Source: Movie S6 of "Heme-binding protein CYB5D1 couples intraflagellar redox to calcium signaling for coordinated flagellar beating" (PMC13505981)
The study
The authors work with the two-flagellated green alga Chlamydomonas reinhardtii and ask how CYB5D1, a flagellar radial spoke protein with a cytochrome b5-like domain, relates to redox state, calcium and beating of the two flagella.

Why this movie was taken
It is one of a series imaging flagellar calcium under different treatments. Here cells were given 40 mM TEMPOL (used as a reducing agent) with 1 mM EGTA, which chelates extracellular calcium to about 150 nM free. Three panels, left to right: CC125 (wild type), cyb5d1 (null mutant) and D58G (cyb5d1 expressing CYB5D1 with one amino acid changed). Cells were immobilised in 1% agarose and carry the calcium sensor MatryoshCaMP6s anchored along the flagellar axoneme; green is presumably its GCaMP6s signal, brighter when calcium rises. The caption says confocal; the text says STED microscopy. The printed clock, in the middle panel, runs from 0 to 30 s. Each panel has a white scale bar, length not stated. Cis and trans flagella are not labelled.

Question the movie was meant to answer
With extracellular calcium chelated and a reducing agent present, does the flagellar calcium signal change over time, and does this differ among the three strains?

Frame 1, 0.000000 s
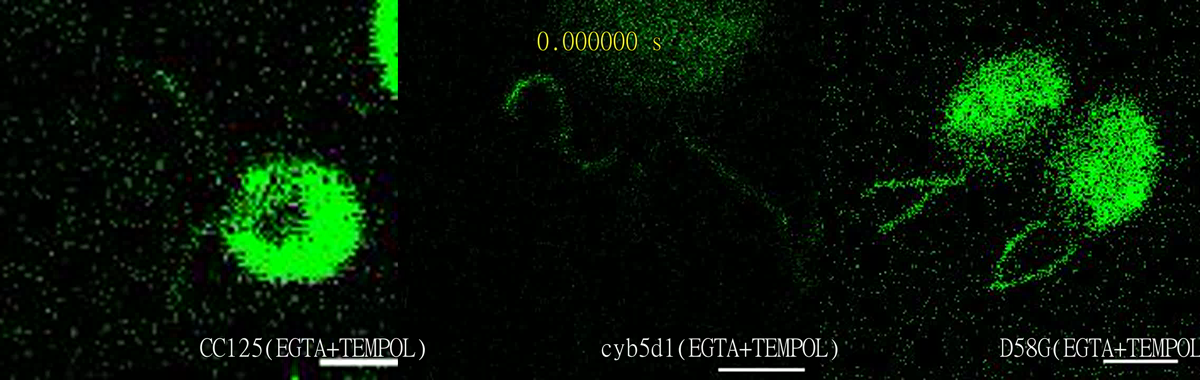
Each Chlamydomonas cell rows with two flagella, cis (nearer the eyespot) and trans, whose dyneins bend a 9+2 axoneme. Radial spokes, where CYB5D1 sits, relay mechanical signals from the central pair to those dyneins. From other work, calcium entering through flagellar membrane channels changes waveform and shifts the balance between cis and trans, which steers the cell, and redox state also biases phototaxis. Here EGTA shrinks the inward calcium gradient while TEMPOL shifts redox, so the test is whether axonemal calcium still changes, and whether that depends on CYB5D1 or its altered residue.

At the start, the axoneme-anchored sensor reports some signal in all three strains. The wild-type flagella barely rise above background. In the cyb5d1 cell, one flagellum is strongly curved and outshines its straighter partner only in its outer hook; the rest of it is as faint as the partner. That could reflect calcium raised locally near the tip, sensor loading or focus. Both D58G cells show two clearly traceable flagella. The strong cell-body signal is probably chloroplast autofluorescence plus unassembled sensor, so it says little about flagellar calcium. Sensor loading and imaging gain may differ between panels, so changes within each flagellum will be more informative than brightness between strains. One frame cannot show whether calcium is steady or fluctuating.

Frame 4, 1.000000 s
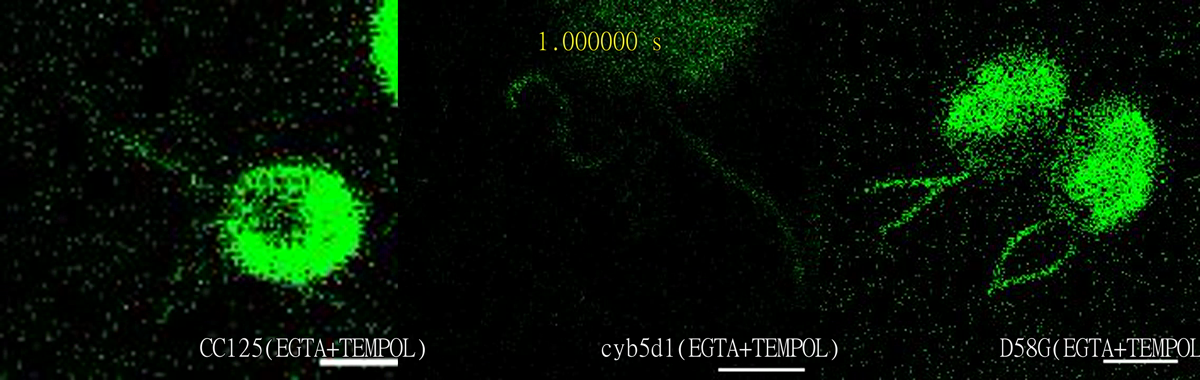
The wild-type cell shifts at least one flagellum while agarose holds its body. Over one second the flagellum on one side takes a different position in each frame, going from a steep arc to a straighter line pointing away from the cell. Free-swimming cells beat at roughly 50 Hz in other work, so a beating flagellum would pass through some 17 cycles per frame and should smear or break up; a single traceable line points instead to slow dynein-driven bending or passive swinging. Its changing visibility cannot be read as calcium, because a moving flagellum also leaves the focal plane.

The cyb5d1 flagella keep their shapes, and both D58G pairs hold theirs, so these axonemes look nearly still. The curved cyb5d1 flagellum loses about a third of its signal in the outer hook, while its middle and its partner barely change. Bleaching should dim both flagella, so calcium falling locally near the tip fits better, though slight defocus of the hook is possible. The D58G sensor signal shows no clear change beyond flicker.

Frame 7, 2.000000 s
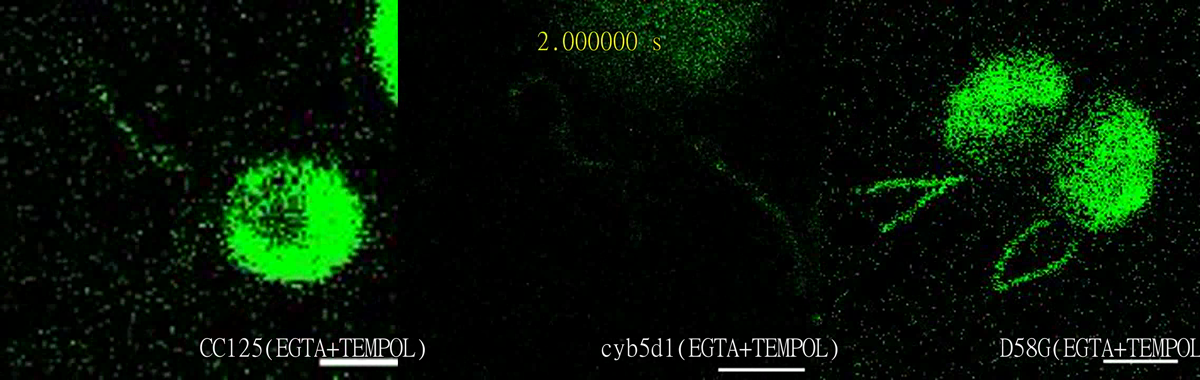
The cyb5d1 cell lets the signal in the outer hook of its curved flagellum sink to the level of the rest of the axoneme. The hook holds about a quarter of its starting signal by 2.0 s, while its partner holds steady. The flagellum's position does not change as it dims, and bleaching alone should dim both, so calcium cleared locally from the outer part of one flagellum is the likelier reading; a small tilt of the hook remains possible.

The wild-type flagellum is still shifting: the more visible one changes from a nearly straight line to a bowed arc, and its faint partner on the other side of the cell can be traced at first, then is lost in the noise. Slow bending or passive swinging would do this, so it does not show that ordinary beating survives low external calcium and TEMPOL. The sensor readout there is too entangled with movement and focus to give calcium.

The D58G flagella stay in place: neither the crossing pair nor the looped pair moves detectably. Their sensor signal persists without a clear rise or fall.

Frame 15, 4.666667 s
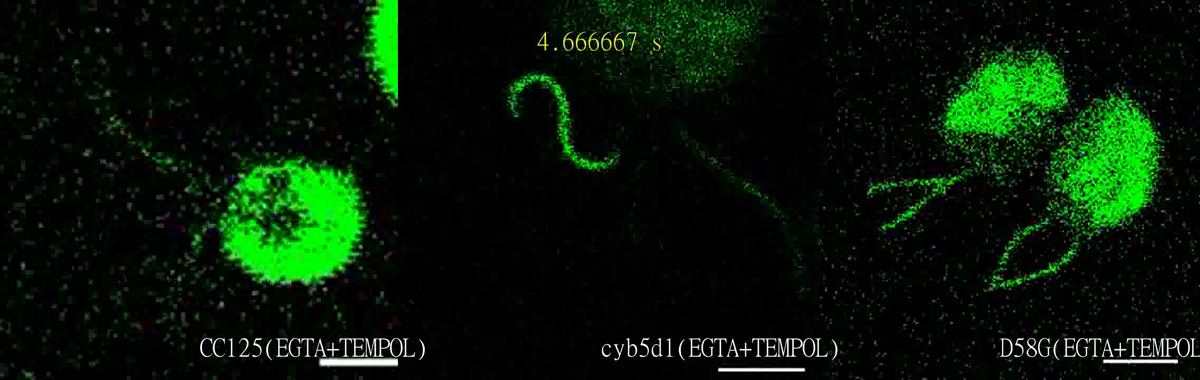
The cyb5d1 cell now produces what look like calcium transients in both flagella, the partner first. The partner brightens only along its middle stretch at 3.7 s, with both ends still faint, and fades over the next second, so calcium can apparently rise in a local stretch of axoneme. The curved flagellum, almost at background by then, brightens in its outer hook at 4.0 s; the rise stays mainly there at 4.3 s and fills nearly the whole length by 4.7 s. Spread or successive channel opening from tip toward base would give this order. Its shape does not change, so bending cannot easily explain it, and the recovery rules out bleaching as the main cause of the earlier dimming. A focus shift remains possible.

If this is calcium, neither CYB5D1 nor normal external calcium is strictly needed for it. In other work, each Chlamydomonas flagellum can raise calcium independently of its partner and the cytosol (PMC5111745). Residual entry or release from inside the cell could supply it; the movie cannot separate these.

Wild-type flagella keep shifting position, with the second appearing only intermittently beside the cell, and show no separable calcium rise. D58G flagella stay visible, nearly still and steady apart from flicker.

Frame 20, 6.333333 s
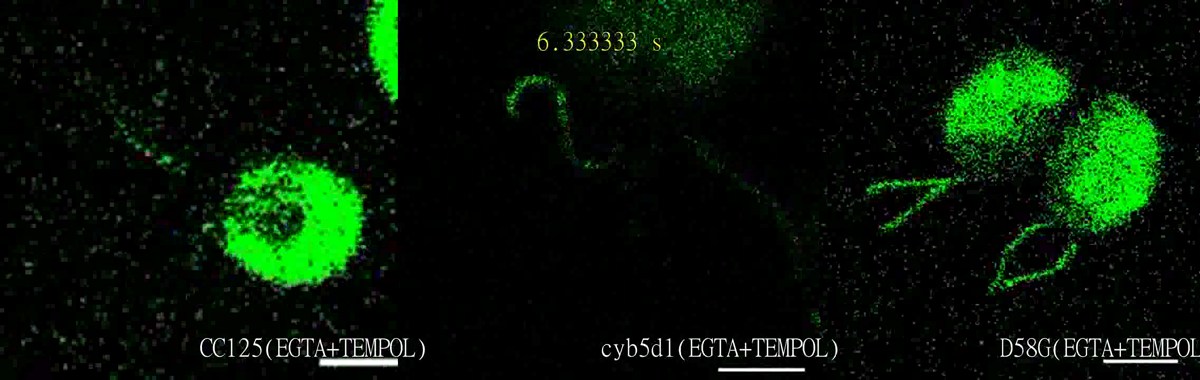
The cyb5d1 cell ends its first full-length calcium transient and begins another in the outer hook. The curved flagellum declines from 4.7 s onward, falling by roughly half every half second, and still holds a clear signal in its middle at 5.7 s. GCaMP6s releases calcium at about 1–5 per second at 20 °C in other work (PMC5138832), a half-time of roughly 0.15–0.7 s. The fall is therefore within what the sensor can follow, and may partly reflect the sensor's own unbinding as well as calcium being pumped out or buffered. By 6.0–6.3 s the outer hook brightens again while the middle and the end nearer the cell go on fading, so a new rise starts near the tip before the last is fully cleared, as at 4.0 s. The partner stays faint without copying this rise and fall.

The wild-type flagellum now keeps a similar arc, shifting less than before. It is clearest at 5.3 s, too briefly to call a transient. D58G flagella remain steady in shape and signal, with no comparable fluctuation.

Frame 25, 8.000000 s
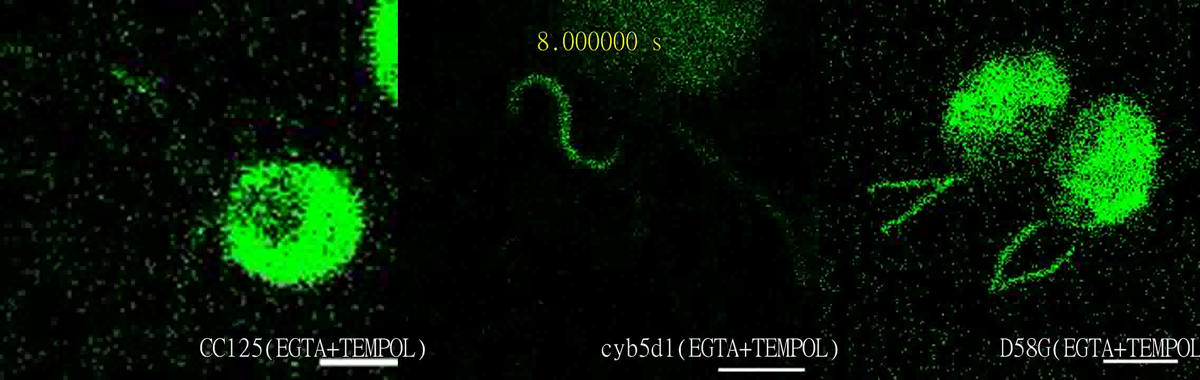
The cyb5d1 cell completes its second apparent calcium rise in the curved flagellum and starts a third. The second spreads from the outer hook into the middle and the bend nearer the cell by 6.7 s, then fades to less than half by 7.3 s. At 7.7 s the signal jumps again in the hook's inner arm and the middle, while the tip stays dim, and by 8.0 s it remains strong there with the cell-side bend clear. The two rises therefore began in different parts of one axoneme, which fits calcium entering or being released at several sites better than a single source at the tip. A slight tilt that brings the cell-side part into focus as the tip leaves it could mimic this. The partner stays faint, so the rises are confined to one flagellum.

The wild-type flagellum goes from an arc to a straighter line by 7.0–7.3 s, and only an outer stretch is visible at 8.0 s. It is therefore still shifting, and no calcium change can be separated from that. D58G flagella hold their shape and signal, still without a comparable fluctuation.

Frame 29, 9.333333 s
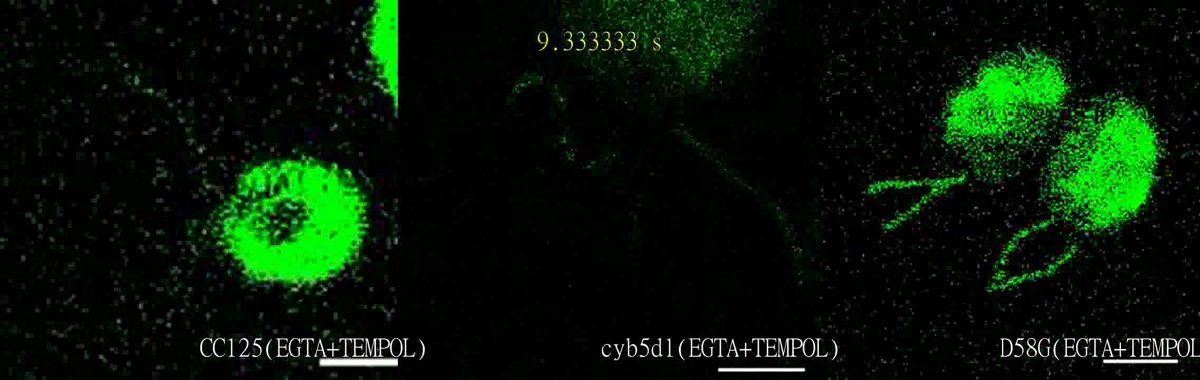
The cyb5d1 cell ends its third apparent calcium rise in the curved flagellum. The flagellum fades stepwise from 8.0 s, with the hook's tip lingering at 9.0 s, and is near background by 9.3 s with its shape kept. The early steps are at a pace GCaMP6s could follow if calcium is pumped out or buffered. The last, between 9.0 and 9.3 s, removes most of the remaining signal at once and is near or beyond what the sensor usually manages, so a slight focus shift may add to it. The partner does not change, so there is no sign that one flagellum moves into focus as the other leaves.

The wild-type flagellum is clearest as a short, straight stretch at 8.7 s, then nearly disappears. The cell body stays in place, so its flagella are moving without rocking it measurably; calcium still cannot be separated from that movement. D58G flagella remain steady.

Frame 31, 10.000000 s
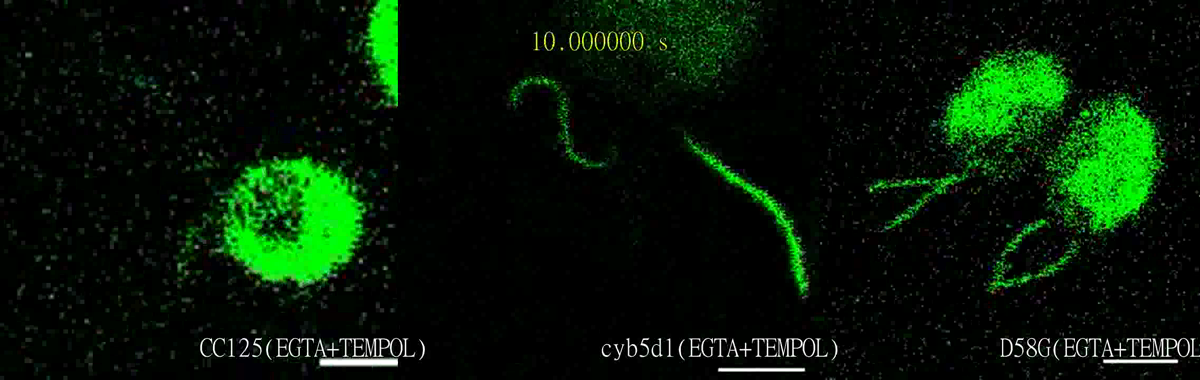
The cyb5d1 cell now appears to raise calcium in both flagella, one after the other. The curved flagellum recovers first, along most of its length, by 9.7 s and is slightly dimmer at 10.0 s. Its partner stays near background at 9.7 s, then brightens about tenfold within one frame along nearly its whole length, with only the end nearest the cell still dim, and with its shape kept. The curved flagellum and cell body do not brighten with it, which argues against an imaging gain change, and refocusing would have to act on one flagellum alone.

Such a rapid rise fits calcium entry or release at many sites better than slow spread from one end. The lag at the cell-side end may be real, or that end may have been scanned just before the rise. GCaMP6s is half-maximal at about 100–300 nM (PMC5138832), so modest residual entry could suffice.

The wild-type flagella remain faint and intermittent while the body stays in place. D58G flagella remain steady.

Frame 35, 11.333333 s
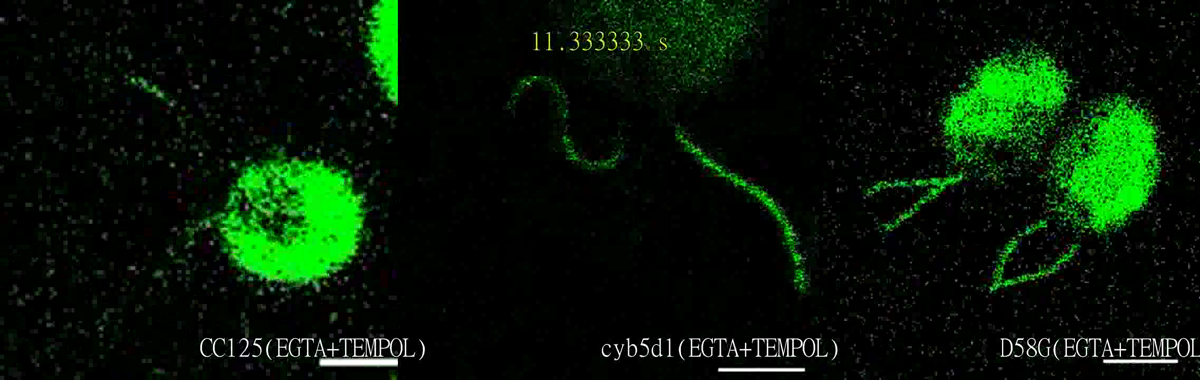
The cyb5d1 cell now appears to have raised calcium in both flagella at once, and both then decline. The partner flagellum holds its full-length flare through 10.3 s, then dims gradually to 11.3 s, when it is still easy to trace. The curved flagellum peaks slightly later, gaining signal in its cell-side bend by 10.3 s and along its length at 10.7 s, before fading. Decay over about a second suits calcium being pumped out or buffered, at a pace GCaMP6s can follow. The overlap suggests the flagella are not always out of step; a shared trigger, such as a membrane voltage change, could act on both with different delays. A small shift of the partner's base toward the cell leaves room for a focus contribution to this joint fall.

The wild-type flagellum traces a faint arc, then shows a straighter outer stretch at 11.3 s as its partner appears near the cell, so movement still masks calcium. D58G flagella remain steady.

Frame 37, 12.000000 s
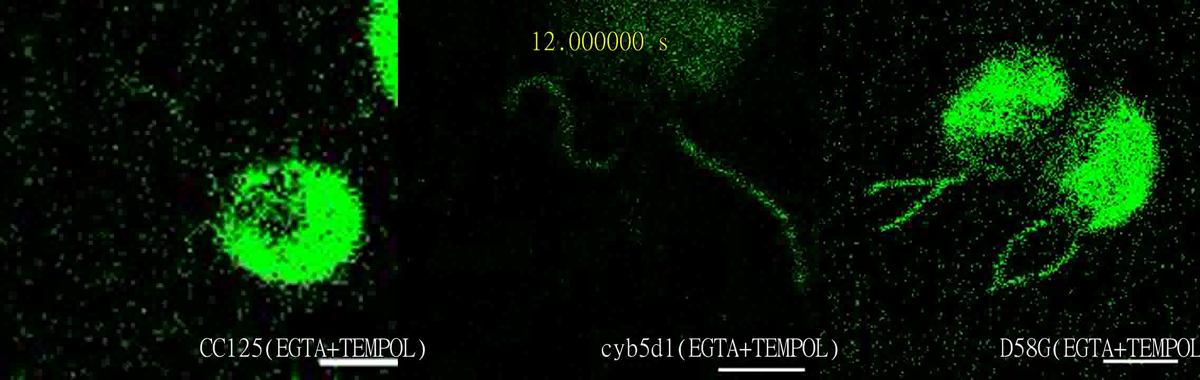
The cyb5d1 cell continues to lower its apparent calcium signal in both flagella. The partner flagellum dims stepwise along its whole length after holding a plateau to about 11.0 s, and now halves roughly every half second, while the curved flagellum is already faint by 11.7 s and stays so. Neither loses its shape, and the partner stays as narrow as when bright, which a flagellum drifting out of focus would not. If calcium were leaving mainly by diffusion into the cell body, the cell-side end should fade first, but it does not; calcium pumps along the flagellar membrane, or axonemal binding proteins such as calmodulin and centrin, acting at many sites fit better. Because the fade is close to GCaMP6s's own unbinding rate, calcium itself may fall faster than the signal.

The wild-type cell keeps shifting its flagella: the outer stretch fades into noise, while the second flagellum shows a small hooked stretch beside the cell at 12.0 s. Calcium remains unreadable there. D58G flagella stay steady; the speckle at 12.0 s also covers empty background, so it is noise.

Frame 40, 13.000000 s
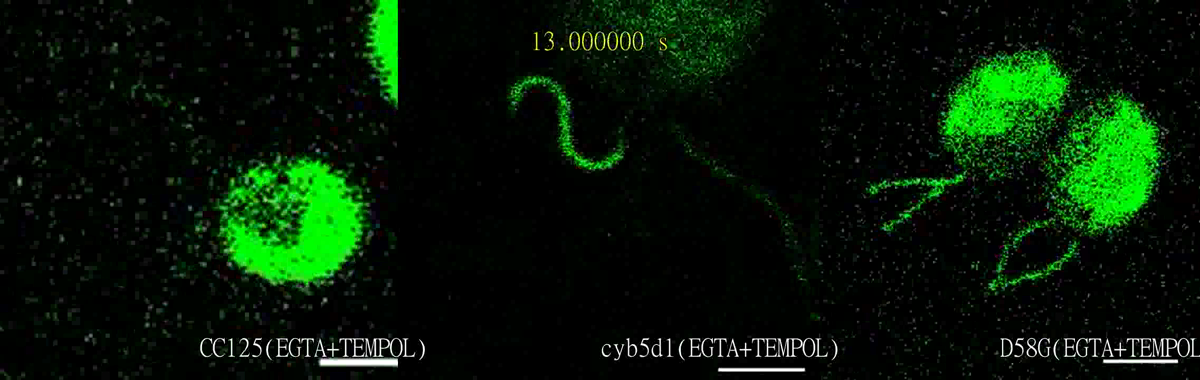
The cyb5d1 cell starts another apparent calcium rise in its curved flagellum while its partner keeps returning toward baseline. The curved flagellum is still faint at 12.3 s, brightens in its middle and cell-side bend by 12.7 s, and is strong through the outer hook by 13.0 s, with its shape kept. Earlier rises appeared first in the hook, so if these are calcium signals, entry or release probably has no fixed starting site; changing tilt could also reverse the order. The partner's decline, now about three seconds long, continues through this rise, so any shared trigger does not act on both flagella every time. Recurrence at irregular intervals of a few seconds suggests repeated calcium release or entry and clearance without CYB5D1.

The wild-type flagella give only faint traces, and the hooked stretch beside the cell is lost by 13.0 s, so calcium there remains unreadable. D58G flagella stay steady in shape and signal.

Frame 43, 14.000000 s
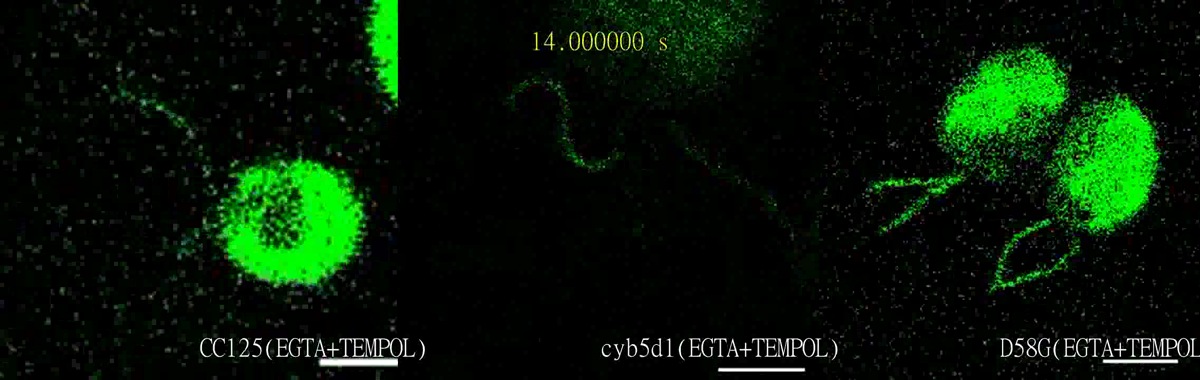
The cyb5d1 cell ends the latest apparent calcium rise in its curved flagellum after little more than a second. The signal dims along the whole length, slightly at 13.3 s, clearly by 13.7 s and to a faint trace at 14.0 s, with the shape kept and the cell body about as bright as before. Clearance at many sites, by pumps or calcium-binding proteins, could produce this even fall. It halves in about 0.4 s, close to the 0.5 s of the partner once that flagellum's plateau had ended, so the two flagella lose signal at similar rates. The partner's longer event reflects its sustained first second, when entry or release probably kept pace with clearance. Both rates lie near GCaMP6s's own unbinding, so they set only a lower limit on how fast calcium is removed.

The wild-type cell shows a longer outer arc of one flagellum by 14.0 s and a faint trace of the second beside the body, more likely from a change of position or focus than from calcium. D58G flagella remain steady.

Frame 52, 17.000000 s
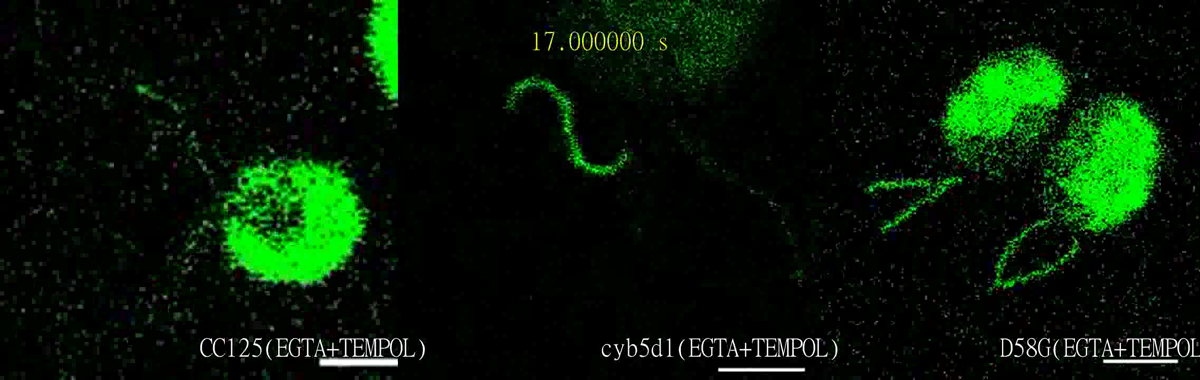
The cyb5d1 cell raises apparent calcium abruptly along its whole curved flagellum at 17.0 s, after a local rise and a quiet spell. The local rise comes at 14.3 s: the cell-side bend becomes as bright as in the full-length rise of 13.0 s, the middle less so, while the outer hook stays dim. It fades in place over the next second without spreading to the tip, so calcium entry or release can stay confined to the cell-side half, perhaps because pumps and buffers stop it. The flagellum is near background through 16.7 s. By 17.0 s, one frame later, it is strong from outer hook to cell-side end, with no matching gain in the cell body, which suggests entry or release at many sites. Its cell-side bend has started to shift slightly by then, so a small change of tilt may contribute. The partner stays faint through 17.0 s.

The wild-type flagellum fades, reappears as an arc by 16.0 s, and by 17.0 s a faint second flagellum shows; a change of position or focus explains this without calcium. D58G flagella remain steady.

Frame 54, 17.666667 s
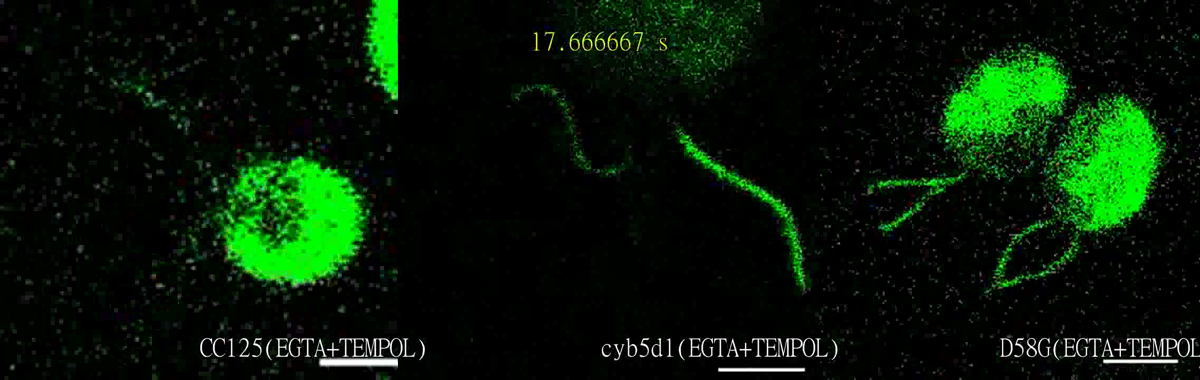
The cyb5d1 cell now appears to raise calcium in its partner flagellum just as the curved one declines, repeating the curved-first order seen near 10 s. That favours a shared trigger, perhaps a voltage change, reaching the two flagella with different delays.

The partner is bright only in its outer part at 17.3 s, with an abrupt edge, and along its full length by 17.7 s. Calcium could have spread from tip toward base, but a rise partway through a line-by-line scan would also create that edge, as it may have left the cell-side end dim at 10.0 s. The partner keeps its shape. The curved flagellum fades along its whole length and also begins to reshape: its outer hook opens and flattens and its middle moves toward the partner by 17.7 s. This is the first clear bending of this axoneme, and it accompanies a calcium rise, although earlier rises as strong brought none. The cell body does not brighten and the partner does not move, so a shift of the whole cell is unlikely.

The wild-type flagellum shows only a faint outer stretch and its partner is lost, so calcium remains unreadable. D58G flagella remain steady.

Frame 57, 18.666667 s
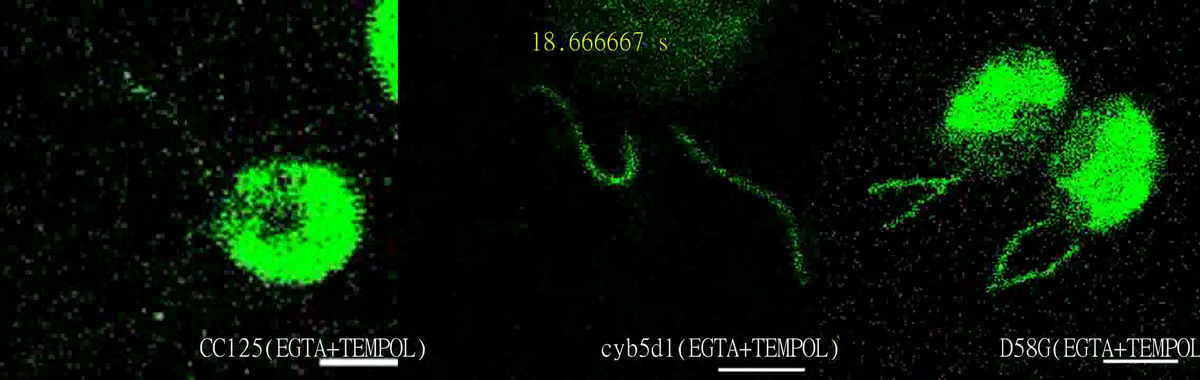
The cyb5d1 cell clears the calcium signal from its partner flagellum, starts another rise in the curved one, and goes on reshaping that axoneme. The partner dims stepwise along its whole length from 17.7 s, with its shape kept. It halves in about 0.4 s, much as it did after its earlier flare once that plateau had ended; this event is shorter because it has no plateau, probably meaning briefer calcium entry or release.

The curved flagellum sinks almost to background by 18.3 s, then brightens within one frame, strongest in the cell-side bend while the outer hook stays weak, as in the local rise at 14.3 s. Its hook keeps flattening, its bend deepens progressively from 17.0 s, and more of its cell-side arm becomes visible, while the partner stays where it was. Slow bending of this one axoneme is the likely cause, perhaps influenced by the calcium rise at 17.0 s, but the movement also makes this latest rise less secure than those at fixed position.

The wild-type cell shows only a faint outer flagellar stretch, leaving calcium unreadable. D58G flagella remain steady.

